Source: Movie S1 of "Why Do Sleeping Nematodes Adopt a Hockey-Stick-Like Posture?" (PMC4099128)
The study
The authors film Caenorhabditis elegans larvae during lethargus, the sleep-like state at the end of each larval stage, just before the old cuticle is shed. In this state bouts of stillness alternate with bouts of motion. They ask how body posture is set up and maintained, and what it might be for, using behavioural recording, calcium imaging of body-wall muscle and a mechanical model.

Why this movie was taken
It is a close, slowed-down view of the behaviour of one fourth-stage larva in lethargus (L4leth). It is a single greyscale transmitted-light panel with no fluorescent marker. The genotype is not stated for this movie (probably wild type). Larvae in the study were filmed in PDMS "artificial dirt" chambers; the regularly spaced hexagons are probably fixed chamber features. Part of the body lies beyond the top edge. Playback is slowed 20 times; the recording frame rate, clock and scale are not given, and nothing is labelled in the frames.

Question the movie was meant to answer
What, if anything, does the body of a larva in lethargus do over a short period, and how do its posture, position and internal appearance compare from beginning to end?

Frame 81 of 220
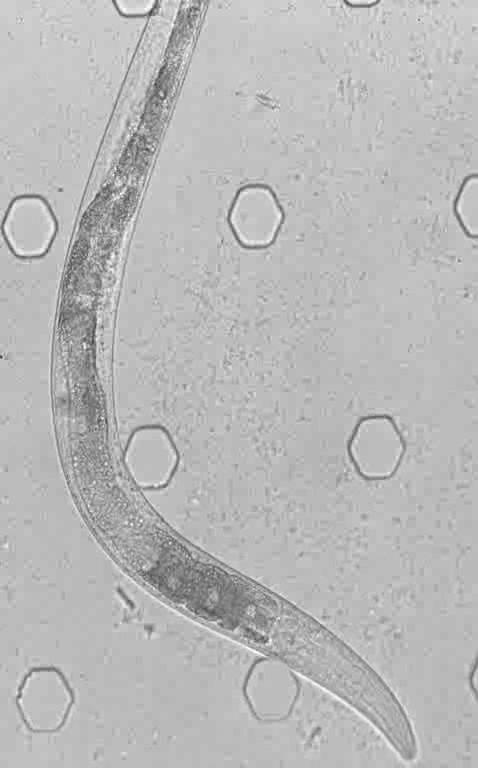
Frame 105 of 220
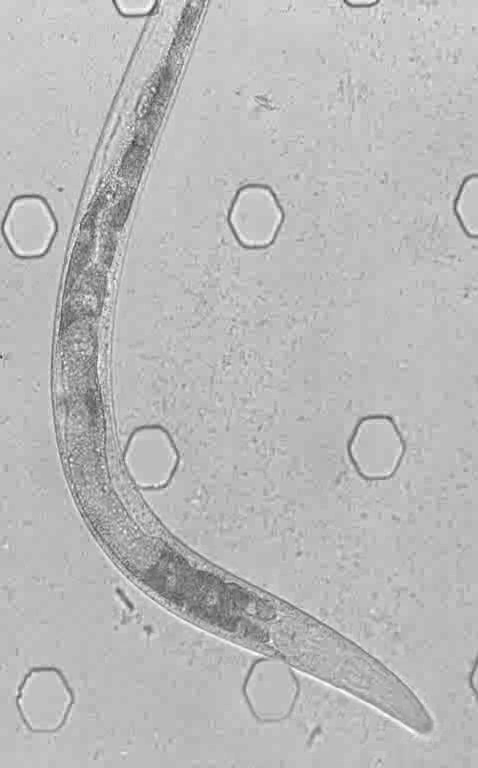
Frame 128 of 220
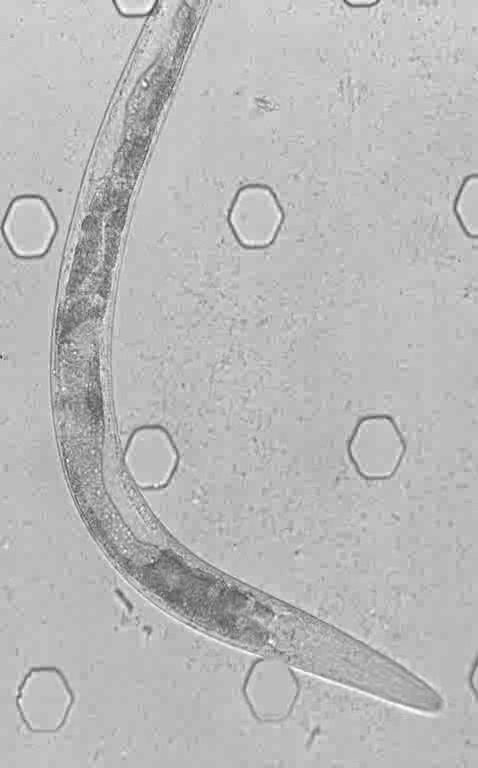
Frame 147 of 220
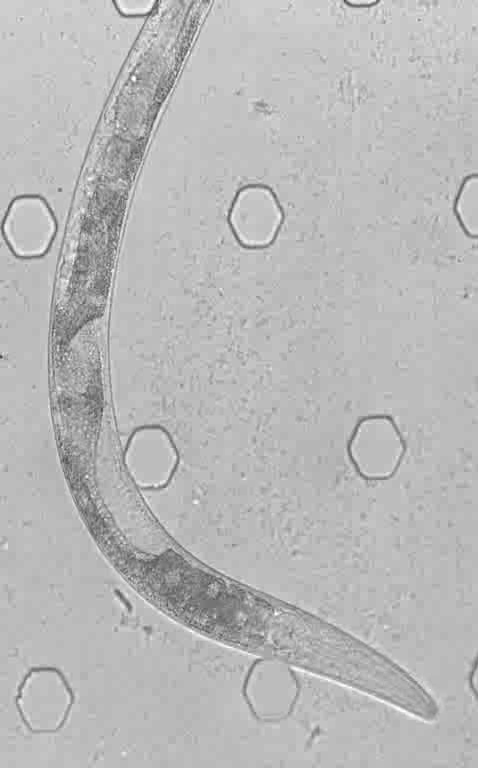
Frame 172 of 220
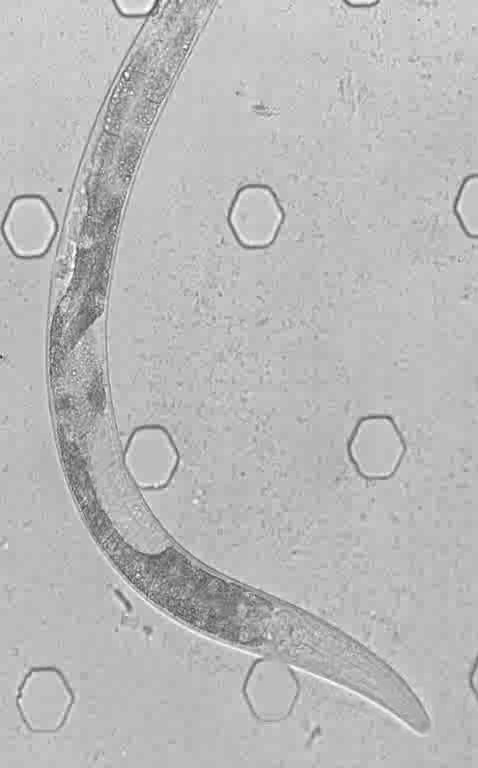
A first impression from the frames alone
The trunk bend survives the quarter-turn stage, when it should be a left-right bend. Seen: the bend and its spacing from the post hardly change while the organs pass through intermediate profiles. Known: trunk motor circuits mainly drive dorsal against ventral muscle, whereas sublateral SIA neurons are needed for flips (PMC5384828). Inference: if the bend starts and ends in the dorsoventral plane, midway it must be lateral. Either left and right muscle quadrants take up the bend in sequence, like a contraction pattern travelling around the circumference, or the posts hold a passive flexible tube while torque comes from elsewhere. The two mechanisms predict opposite muscle activity in mid-roll.

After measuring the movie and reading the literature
Sleeping worm stays bent while rolling over
A sleeping worm larva keeps most of its bend while its trunk rolls over (2 of 2 filmed flips), so halfway through the roll the bend must run left to right; this is real, but the source paper already describes and models it.

A larva in its moult-time sleep sometimes rolls half a turn about its long axis. The first reader noticed that the trunk bend survives the middle of this roll and argued that the bend must then lie left to right, although trunk motor circuits mainly oppose dorsal and ventral muscle.

The cause cannot be tested here: that needs calcium in each muscle quadrant during a flip, a chamber without posts, and muscle inhibition in mid-roll.

The observation holds in 2 of 2 filmed flips, one animal each. In the main movie a vulva-like notch moves from the inner to the outer side, and texture crosses the bend from about frame 61 to 157. Over a long window the inner wall turns 63.4±2.4 deg before, 65.9±0.6 deg in frames 94-160 and 66.0±0.9 deg after. Some measurements go against 'hardly changes'. Over a shorter window the turn falls from 50.2 to about 45 deg, and the stretch by the post opens from 189 to 296 px radius while its neighbour tightens. In the muscle-calcium movie the bend goes from 99-100 deg to 92-95, dips to 85, then exceeds its start. The bend survives, but is not rigidly fixed.

Muscle signal is ambiguous. In the calcium movie the inner half brightens from frame 60, which fits active contraction; but from frames 43 to 59 the outer half is brighter while the bend holds, and rotation itself changes projection. The main-movie worm meets posts on alternate sides, so passive support is open for this animal; no post is visible inside the calcium-movie bend.

The puzzle is already the centre of the source paper. Its model keeps curvature magnitude constant while its direction rotates through four quadrants, and confinement to a plane turns this into a roll with posture maintained (Fig. 4; Movie S6). The unconfined and dorsoventral model movies leave the plane or straighten. The Discussion states the reader's point: at π/2 the left and right quadrants lie on the outer and inner sides, so each must be controlled independently. Active maintenance is shown only for bends at rest. PMC5384828 later found that SIA neurons are required and fire together, unequally, without a clear sequence.

Verdict: real, 2 of 2 flips, and already published with this argument. The lateral bend follows from geometry; which muscles hold it is untested. The shift of the bend along the body is a small extra from one animal among posts.

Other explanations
1) Posts passively hold the bend. For: the body outline meets posts on alternate sides at about 0-28, 485 and 760 px, a three-point arrangement; outer muscle signal exceeds inner for part of the S2 roll. Against: S2 keeps its bend with no post visible on its concave side; static bends in quiescence are actively maintained (Fig. 2), though that was measured at rest, not in a flip. Chamber walls could still act in S2. About 20% as the main cause.
2) Out-of-plane bend seen in projection. For: one focal plane; S2 dips to 85%. Against: the main-movie bend over 350-680 does not shrink, width stays about 60 px and the outline stays sharp. About 7%.
3) Codec, repeated frames or drift. Key-frame pulses occur every 12 frames, but organ motion is continuous and posts stay fixed. Rejected.
4) The trunk twists rather than turning as a unit. Summed texture shift is 26, 18, 24 and 5 px in four regions, but the tracker loses features, so this is weak. It is compatible with the main explanation.

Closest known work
PMC4099128 (the source, opened): same observation, same quarter-turn argument, same conclusion that left and right quadrants must differ. Left as new: only the bend-angle measurement through these two flips and the shift of the bend along the body.

PMC5384828 (opened in part): ceh-24 and the SIA neurons are needed for flipping; SIA calcium rises together and unequally; optogenetic activation induces some flips; planar-confinement model. It differs by imaging neurons, not muscle quadrants, and by arguing against sequential choreography.

Searches in checks gave no closer title; no other paper was opened.

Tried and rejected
- Peak curvature from the inner edge was unreliable at the post corner; replaced by circle fits leaving out 462-508 px and by tangent angles.
- The outer edge was lost to gut texture in late frames and not used for curvature.
- Summed texture shift as roll angle lost features late in the roll; used for timing only.
- The first two S2 tracings failed or cut off part of the worm; the third follows the whole body.
- 'Total bend constant within 3 deg' as a general statement: dropped, since it fails for the 420-620 window and for S2.
- S2 brightness as proof of quadrant activity: rejected, because of projection and because outer exceeds inner for part of the roll.

